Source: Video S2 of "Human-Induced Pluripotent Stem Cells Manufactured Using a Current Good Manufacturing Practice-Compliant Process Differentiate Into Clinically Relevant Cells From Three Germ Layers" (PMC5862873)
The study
The authors take two human iPSC lines reprogrammed from cord blood CD34+ cells, LiPSC-18R and LiPSC-ER2.2, and test directed differentiation towards cardiac, neural and endodermal lineages in defined, feeder-free culture.

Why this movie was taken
It belongs to the cardiac part. It shows LiPSC-ER2.2 on day 14 of a flat (2D) cardiomyocyte protocol: near-confluent cells receive CHIR99021 (Wnt pathway activation) from day 0, Wnt-C59 (Wnt inhibition) from day 2, then cardiac differentiation medium alone. The general protocol gives 6 µM CHIR99021; the dose for this clip is not stated. Single transmitted-light colour view, with no fluorescent marker; the paper reports a Nikon Eclipse Ti inverted microscope for its videos. The frames have no clock or scale bar, and frame interval and magnification are not given. The file has 1924 frames, only about 219 distinct, so many repeat. The pale diamond shape at top left is not explained.

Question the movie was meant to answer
Is there any movement in the culture at this stage, and if so, where is it and what is its pattern over time?

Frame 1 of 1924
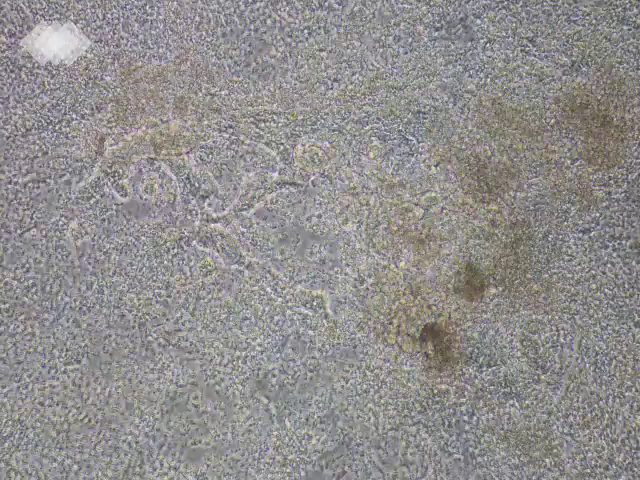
By day 14 these iPSC descendants should have passed through two opposed Wnt steps. CHIR99021 inhibits GSK3, so β-catenin accumulates and pushes pluripotent cells toward mesoderm; Wnt-C59 then blocks Porcupine, the enzyme that makes Wnt ligands secretable, which favours cardiac mesoderm. In similar cultures, the resulting immature cardiomyocytes fire spontaneously: each action potential admits calcium, the sarcoplasmic reticulum releases more, and sarcomeres shorten. Gap junctions carry the impulse between neighbours, so a coupled patch twitches as one and tugs on attached non-muscle cells. The movie tests whether this machinery works here, and whether any beating is local or sheet-wide, regular or sporadic.

At this moment the culture is a crowded, almost continuous layer that has stopped being uniform. Curving ridges border smoother, apparently thinner areas, suggesting that the sheet has folded or pulled itself into strands. Elsewhere cells seem to have piled up into thick mounds that block more light, the densest being two compact clumps; these could be multilayered, possibly contractile tissue, or partly trapped dead cells. Without a marker, structure cannot identify cardiomyocytes, and one still frame cannot show contraction. Repeated shortening and relaxation, distinct from whole-field drift, would be the functional evidence.

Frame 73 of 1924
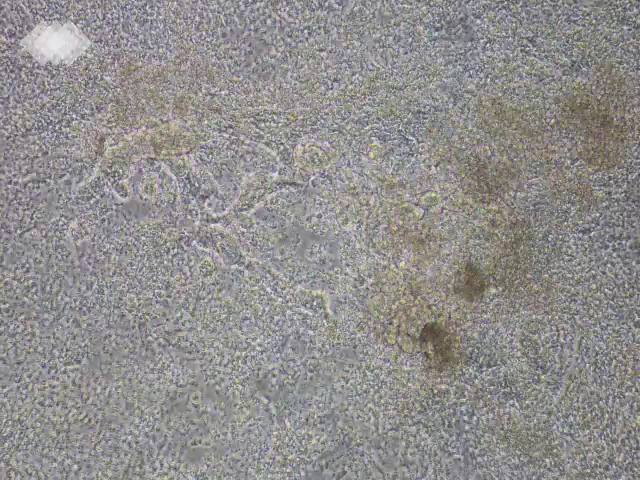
The culture shows no resolvable contraction over this stretch. The curving ridges, the rounded body beside them and the two dense clumps keep their spacing and outlines, and the small changes in texture along the ridges are no larger than the flicker between frames. A shortening patch should pull neighbouring ridges toward it and then let them spring back, and I see neither.

The layer is therefore either mechanically at rest, as muscle is between beats while its membrane slowly depolarises back toward threshold and calcium is held in the sarcoplasmic reticulum, or simply not contractile here. This quiet stretch cannot separate the two. Because the file repeats many images, it probably holds only a handful of distinct moments, so a brief twitch could also have been missed. The stillness does argue against steady drift or slow remodelling of the sheet, giving a stable baseline for judging any later local tug.

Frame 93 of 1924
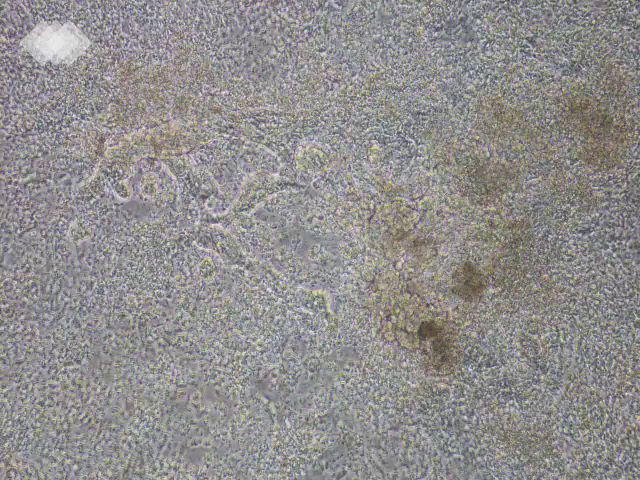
The thick mound between the ridges and the two compact clumps now shortens, the first movement here that looks like muscle contraction. Its upper and lower lobes start together, soon after the interval opens, and converge on a nearly still point between them while dark creases deepen at their borders. Shortening is fast at first and slower by the end, with no release yet.

Probably a coupled group of immature cardiomyocytes has fired: calcium released into the cytosol lets myosin pull on actin, and gap junctions make the lobes act as one.

The pull reaches beyond the mound. The larger clump is drawn in, the smaller clump follows over a somewhat shorter distance, and the rounded body between the mound and the ridges is dragged toward the mound, so the neighbouring layer is soft enough to be stretched. The clumps and rounded body may be carried passively. The folded strand and the far parts of the layer stay put, so this is not stage drift.

One inward pull could still be a one-off settling. Relaxation followed by repetition would make it a beat.

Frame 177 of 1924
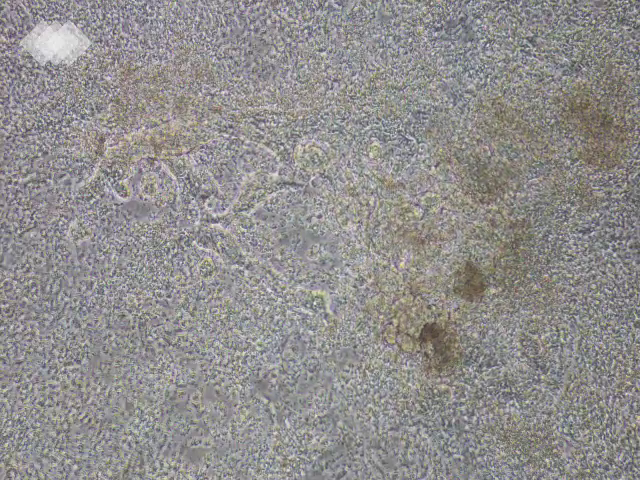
The mound now relaxes, supplying the recoil missing from the last note. It finishes shortening in the first quarter of the interval and holds; then, near the middle, all its lobes let go together and it is almost back to its resting shape well before the end. Both clumps slide back outward and the rounded body between mound and ridges returns toward the fold, so tissue the mound had stretched recovers with it.

Contraction, hold and release fit one beat of a coupled cardiomyocyte group and make one-off settling unlikely. Probably SERCA pumps calcium back into the sarcoplasmic reticulum and the sodium-calcium exchanger expels some, so myosin lets go of actin and the stretched matrix and neighbouring cells pull the tissue back. The release begins quickly and ends in a slow tail, as elastic recoil against fading cross-bridges would.

The folded strand does not move during this beat. With no clock, the beat's duration is unknown, and a second cycle is needed to show rhythm.

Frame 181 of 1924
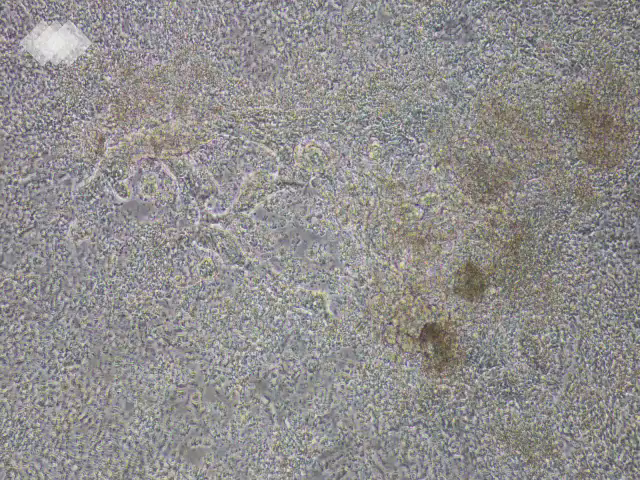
The culture makes no resolvable movement in this very short interval. The ridges, the ring-like body they enclose, the rounded body beside them and both dense clumps stay where the mound's relaxation left them. Fine grain changes abruptly across the whole layer at once, including tissue that never moved, which is a refresh of the compressed image and not a wave of shortening cells. A contraction should displace tissue, and nothing is displaced.

The mound is therefore probably at rest, with cytosolic calcium low and too few cross-bridges attached to generate visible force. Its release was already over before this refresh, so the recoil of the last interval does not depend on lost image detail. Four frames, some possibly repeats, are too few to measure a pause between beats, and a second cycle is still needed.

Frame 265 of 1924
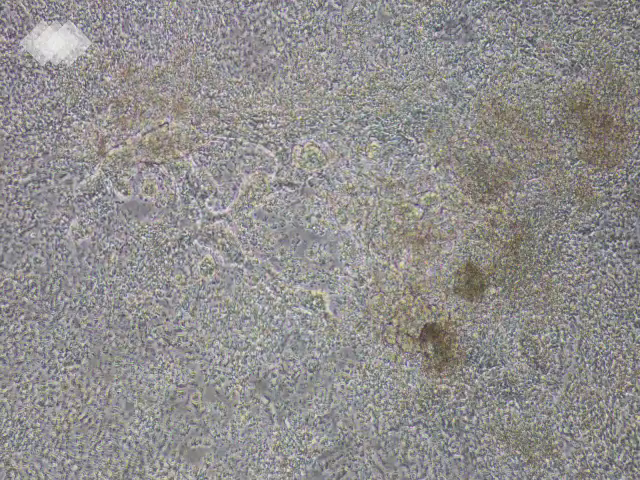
The folded region now contracts while the mound rests, so the culture has a second, separate contractile site. Before the middle of the interval the thick strand above the ring-like body is drawn down toward that body, while the looped ridge nearer the mound and the tissue below the ring are drawn up. The ring-like body lies where these pulls meet and hardly moves, much as the mound's own centre stayed still. The strand gains a sharp, dark crease along its upper edge as it bunches, then holds the shortened shape to the end.

Probably a second coupled group of cardiomyocytes in or under the fold has fired, with calcium release engaging actin and myosin there. The looped ridge moves slightly before the strand, which may mean that excitation starts near the loop and spreads.

The rounded body and the mound's nearest edge are pulled toward the fold, the opposite direction to their movement in the mound's beat. The two sites are therefore tied mechanically through the layer between them, yet the mound itself does not fire, suggesting weak electrical coupling or separate pacemaker cells. Release and repetition are needed to call this a beat.

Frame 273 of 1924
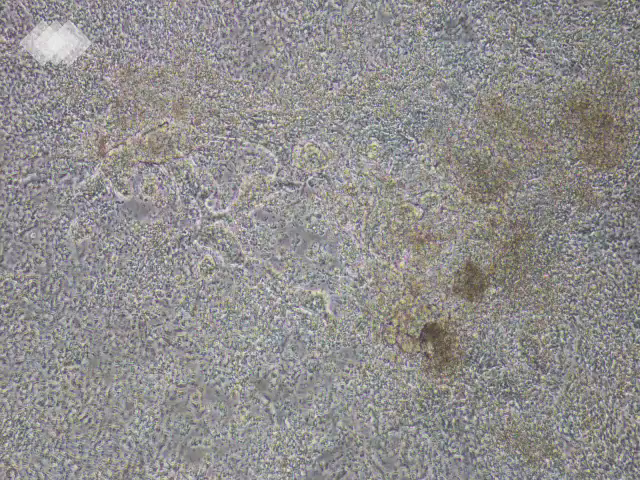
The folded strand is still nearly fully shortened over this short interval and at most is just starting to loosen. Its upper crease keeps its place and the looped ridge and rounded body remain displaced toward the fold, the rounded body slipping back very slightly. Parts of the strand slide a little sideways along it, which could mean that some of its cells begin to let go before others. The mound and its two clumps stay at rest.

Cross-bridges in the fold are probably still holding tension, so this group stays shortened for a noticeable time before calcium is cleared. A passive fold could look the same in one frame, but this one has just been pulled in from a different resting position, so tension is the better reading.

Fine texture is redrawn across still tissue too and is not part of the movement. Clear recoil is still to come.

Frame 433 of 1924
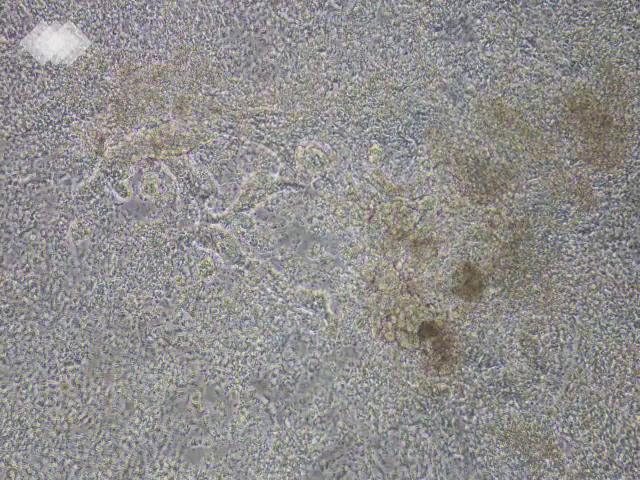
The two sites now show opposite phases of their cycles. Early in the interval the folded strand lets go: it springs back from the ring-like body, the looped ridge drops back, the rounded body returns, and the strand's upper crease fades. Contraction, hold and release complete one beat of the fold, so it is muscle-like tissue and not a passive crease.

Both sites then rest. In the last frames the mound bunches up a second time, its upper and lower lobes starting together, with dark creases between them. Both clumps are drawn inward and the rounded body is pulled toward the mound. The same tissue repeating the same movement after a long rest makes this beating. Probably its pacemaker-like cells slowly depolarised to threshold, and new calcium release re-engaged actin and myosin.

The mound's two onsets lie about 340 file frames apart, and the fold fired between them without any movement of its own at either mound beat. That argues for two pacemakers, although one fold beat cannot exclude a shared rhythm with a fixed delay.

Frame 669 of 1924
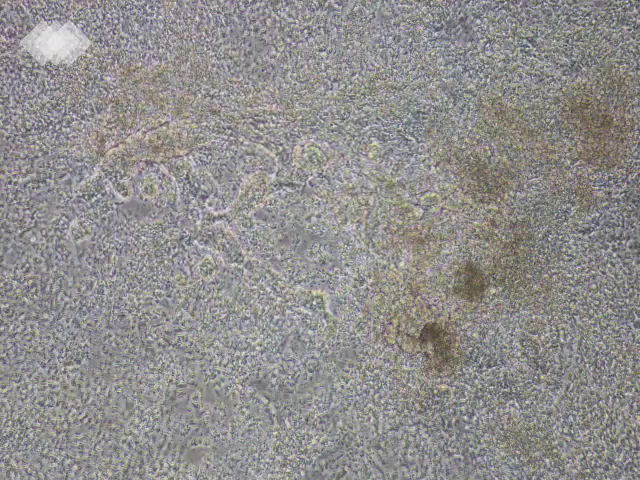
The mound completes its second contraction and relaxes, and later the fold begins its second. The mound is still shortening as the interval opens, holds briefly, then releases all its lobes together while both clumps slide outward and the rounded body recoils toward the ridges. Probably SERCA and the sodium-calcium exchanger have again cleared calcium. The mound then rests for the remaining, longer part of the interval.

Close to the end, the looped ridge and then the folded strand are drawn toward the ring-like body again, the strand's upper crease returns, and the rounded body is pulled toward the fold. The last frame catches this shortening still in progress.

The fold's second onset follows its first by roughly 435 file frames, whereas the mound's two were about 340 apart. The fold also fires later in the mound's cycle than before. A single pacemaker with a fixed conduction delay would keep that delay constant, so two groups with their own pacemaker cells are the better reading. Repetition with displacement makes compression an inadequate explanation for the fold's changes.

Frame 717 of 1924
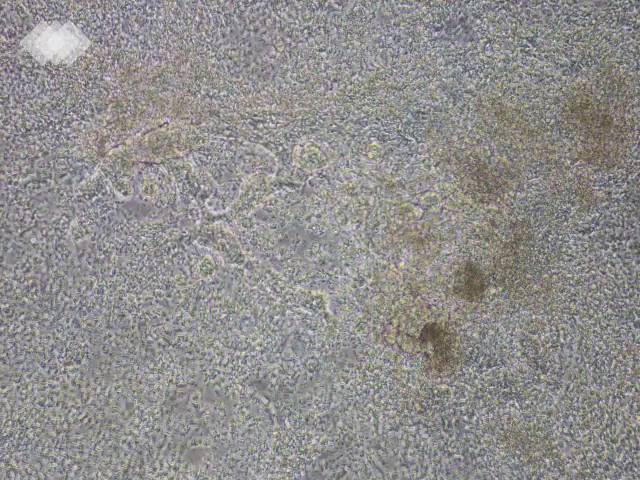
The fold finishes its second contraction and holds it, while the mound rests. Over the first part of the interval the folded strand moves the last distance toward the ring-like body and its upper crease sharpens; it then stays shortened, loosening only slightly at the end. The looped ridge remains drawn up and the rounded body remains pulled toward the fold. Tissue between the fold and the mound is thus held under tension by the fold alone.

Probably calcium stays high enough in the fold's cells to keep cross-bridges attached. The hold looks about as long as in the first fold beat and longer than the mound's, which could come from a longer action potential, slower calcium removal or a different load; the movie cannot separate these.

The mound's lobes do not converge and its clumps stay at their resting positions, so calcium there is probably low while pacemaker-like cells drift toward threshold. By the earlier spacing, its next beat is due soon.

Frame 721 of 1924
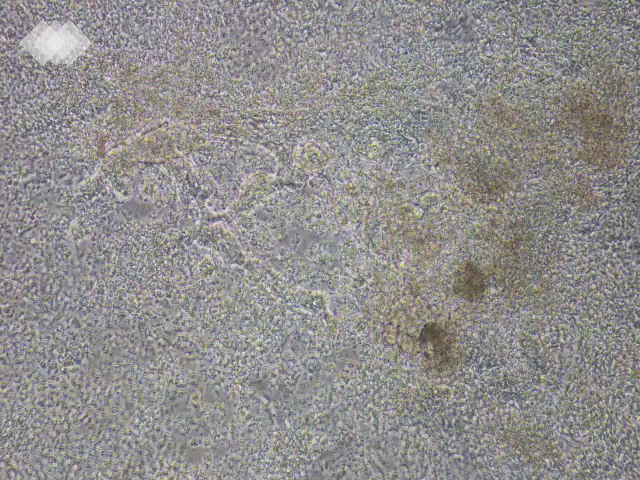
The fold starts to relax over these four frames while the mound stays at rest. The looped ridge drops back most, the strand shifts slightly and is still close to fully shortened, and the rounded body slips back a little from the fold. The loop led the strand at the start of contraction too, so its cells may be excited first and clear their calcium first; a smaller load on the loop would also let it recoil sooner.

The strand's upper crease is still sharp, as expected while most of its shortening remains. Fine grain is redrawn at once across the whole layer, but tissue away from both sites is not displaced by that redraw, so the loosening is probably real.

The mound's lobes and both clumps keep their resting positions, with calcium probably low and few cross-bridges attached. The interval is too short to add to either rhythm.

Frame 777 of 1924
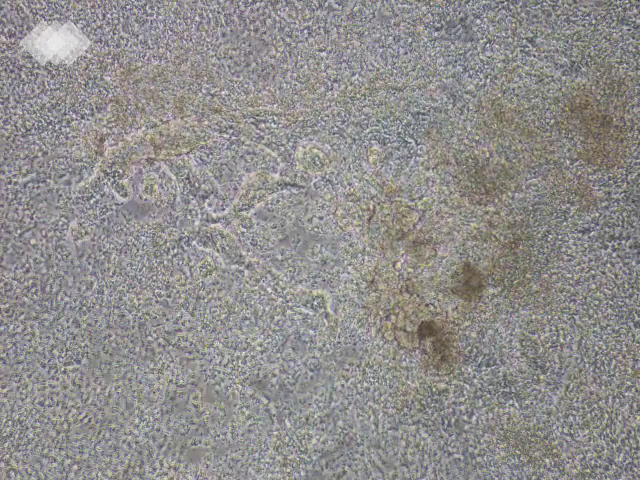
The fold relaxes and then the mound contracts a third time. In the first half of the interval the looped ridge and the folded strand spring back, the strand's crease fades and the rounded body returns, completing a second full beat of the fold. Just as the strand becomes almost slack, the mound's upper and lower lobes start to converge together, dark creases open between them, both clumps are drawn inward and the rounded body is pulled the other way, toward the mound. By the end the mound is almost fully shortened.

The lobes starting together suggests that gap junctions spread one action potential through the group, triggering calcium release and shortening.

The mound's onsets are now about 340 and 330 file frames apart, consistent with a regular pacemaker, although a rate in real time cannot be given. The mound fired soon after the fold let go this time, but long after it in the previous cycle, so the fold's release is unlikely to be what triggers it.

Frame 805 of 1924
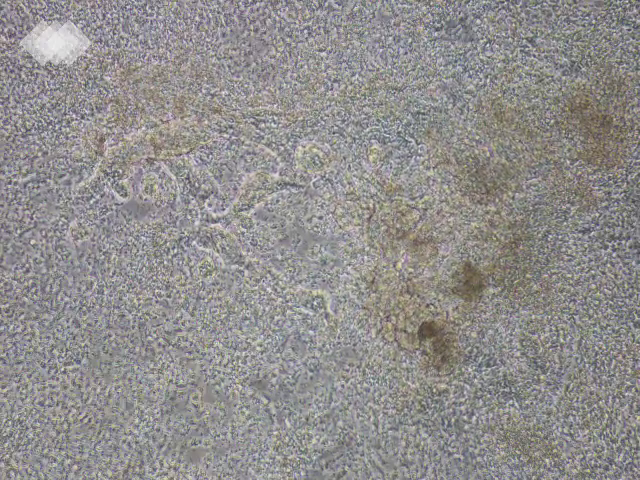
The mound holds its third contraction through most of this interval, then starts to let go. Its lobes stay converged until close to the end; then all of them begin to slide apart, both clumps move outward and the rounded body recoils toward the ridges. About a quarter of the shortening has been given back by the last frame.

A lasting hold followed by release repeats the earlier cycles, which supports a stereotyped beat. Probably the calcium transient is now ending, with SERCA and the sodium-calcium exchanger lowering cytosolic calcium so that cross-bridges detach and stretched tissue recoils. Creases still show because relaxation is incomplete.

The folded strand is slack and does not move with the mound, as in the mound's earlier beats. The fold is therefore not being driven by this excitation, and the force that stretches the layer between them does not visibly trigger it.

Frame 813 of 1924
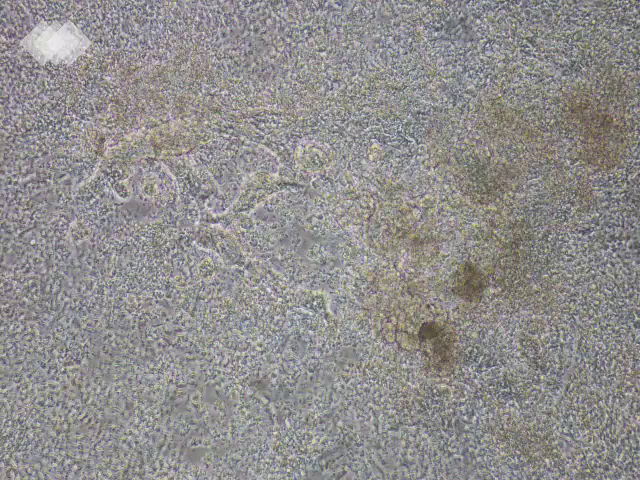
The mound is in the steep part of its third relaxation, with about half of the shortening still present at the end. Its lobes spread apart, both clumps slide outward and the rounded body recoils further toward the ridges, all within these few frames, while the creases between the lobes soften. Probably calcium is falling fast, cross-bridges are detaching faster than they reattach, and stretched matrix and neighbouring cells are pulling the tissue back.

Upper and lower lobes return together, so the whole group seems to be released by one calcium decline and not region by region.

Fine texture is redrawn across the whole layer at once, including tissue that never moves, and this exaggerates the loss of the creases; the displacement of the clumps is the better evidence. The folded strand stays slack. The mound should finish relaxing and then enter another long rest.

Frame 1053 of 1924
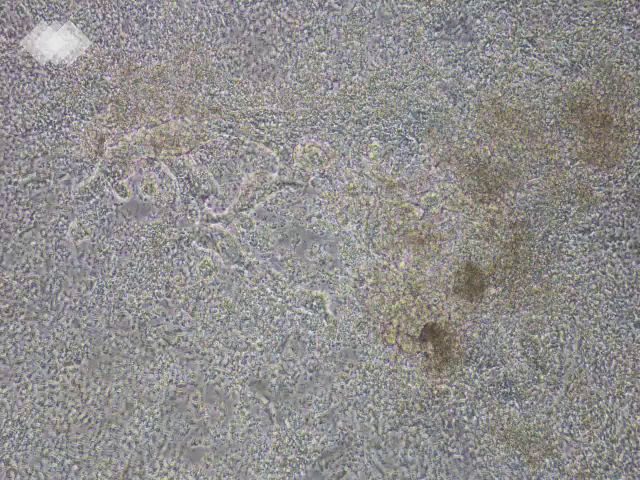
The mound completes its third relaxation and then both sites rest. Early in the interval its lobes spread the remaining distance, both clumps slide outward, a pale notch reopens in the larger clump, and the rounded body returns to its resting place. The return is fast at first and ends in a slow tail, probably as the last cross-bridges detach and stretched matrix recoils.

For the longer remaining part nothing is displaced. The upper lobes regain a sharp outline and a dark crease, but no lobe or clump moves inward, and gradual sharpening of the image after a refresh explains it. Creases alone are therefore weaker evidence of shortening than movement of the lobes and clumps.

The folded strand also stays slack throughout, the first long stretch with both groups quiet together. Calcium is probably low in both while their pacemaker-like cells drift toward threshold. Counting frames, neither the mound nor the fold is overdue for its next beat.

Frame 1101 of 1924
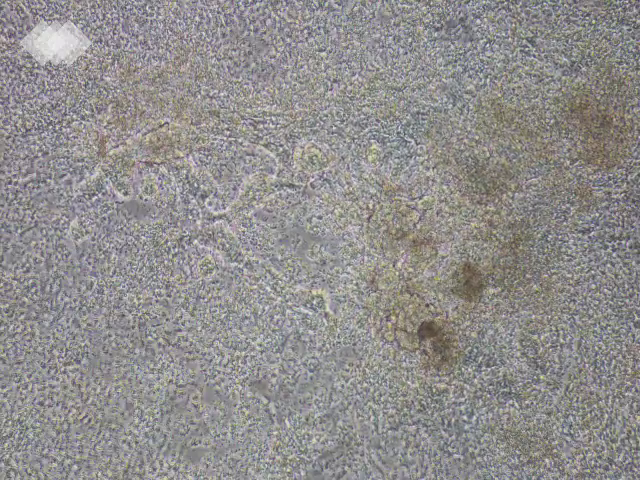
Both sites contract in this interval, the fold first and the mound soon after, so their beats overlap for the first time. Soon after the start the looped ridge and the folded strand are drawn toward the ring-like body and the strand's upper crease returns. While the strand is still held short, the mound's upper and lower lobes begin to converge together, dark creases open between them and both clumps are drawn inward.

The rounded body between them records the contest: it is first pulled toward the fold, then reverses and is dragged toward the mound as the mound takes up tension. Probably each group has its own calcium release, and the layer between them transmits force in both directions.

This is the fold's third onset, roughly 410 file frames after its second, and the mound's fourth, about 340 after its third. Each keeps its own spacing. The closeness of the two onsets need not mean that the fold triggered the mound: the mound fires when its own rhythm predicts, and the fold's earlier beats fell elsewhere in the mound's cycle.

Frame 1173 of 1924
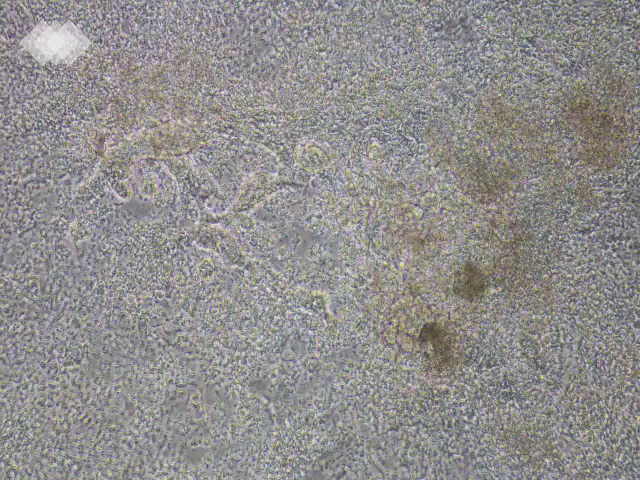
Both groups hold and then relax, the fold before the mound. The mound first completes its fourth contraction while the folded strand is still short, so the tissue between them is pulled from both ends. Near the middle of the interval the looped ridge and then the strand spring back, and the strand's crease fades. The mound follows within a few images: its upper and lower lobes spread together, both clumps slide outward, the larger clump's pale notch reopens, and the rounded body, now free of the fold, recoils from the mound. Both sites are nearly at rest by the end.

Probably calcium is cleared independently in each group, allowing cross-bridges to detach and stretched tissue to recoil. The mound's hold has about its usual length despite the opposing pull, so the fold's contraction does not visibly cut its beat short.

Grain is redrawn at the end across still tissue, but the lobes had already moved back, so the release does not rest on fading creases.

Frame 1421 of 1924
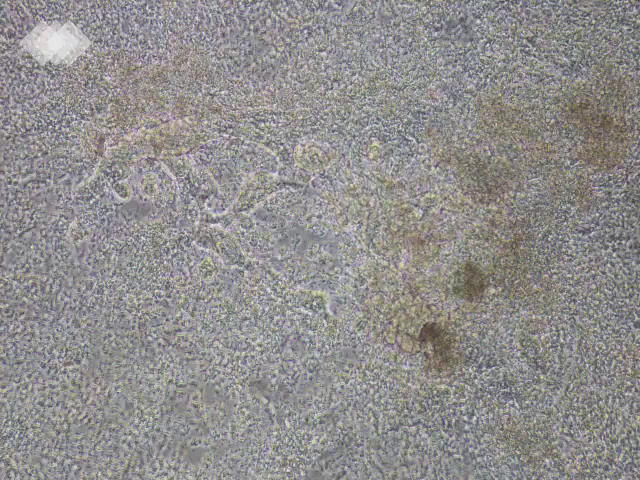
Both sites rest through almost all of this interval. The mound's lobes, its two clumps, the rounded body and the folded strand keep their resting positions, so calcium is probably low in both groups and few cross-bridges are attached, while pacemaker-like cells drift slowly toward threshold. A dark crease between the mound's upper lobes sharpens from about the middle without any displacement, which is image refinement between refreshes and not a weak local twitch.

In the last frame the mound begins to move: its upper and lower lobes start to converge slightly and the clumps edge inward. This is probably the start of a fifth contraction, caught as calcium release first engages the cross-bridges. It comes about 330 file frames after the fourth onset, close to the earlier spacing.

The fold does not move with it. Counting frames, its own next beat is not yet due, so a quiet fold here fits a slower, separate rhythm.

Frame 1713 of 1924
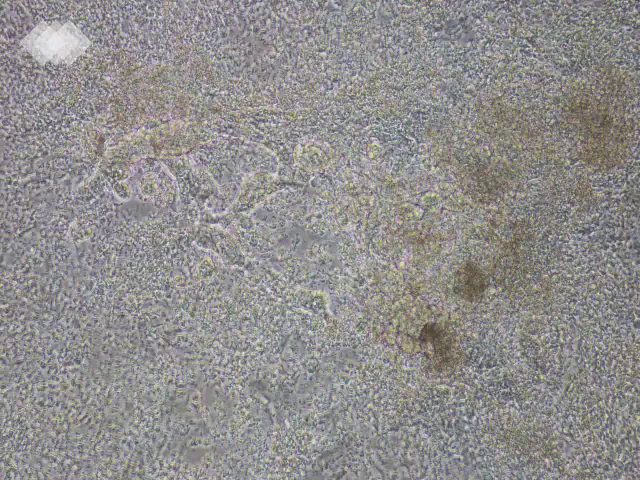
The mound completes its fifth contraction, and the fold contracts for a fourth time as the mound lets go. Early in the interval the mound's lobes converge together, both clumps are drawn in, and the rounded body is pulled toward the mound. After a short hold the mound relaxes; at almost the same moment the looped ridge and the folded strand shorten toward the ring-like body, the strand's crease returns, and the rounded body swings across to the fold. The strand holds, then springs back, and both sites rest for the longer remaining part.

The fold's onset again comes roughly 410 file frames after its last, while the mound keeps about 340. Counted from the mound's preceding onset, the fold has fired at a different delay in each of its four beats, sometimes in the mound's rest and now during its release. That shifting phase suggests two groups of immature cardiomyocytes with separate pacemakers and little electrical coupling, linked only by force through the layer.

Calcium release and clearance are inferred. Later sharpening of the mound's lower lobes occurs without displacement, so it is image refinement.

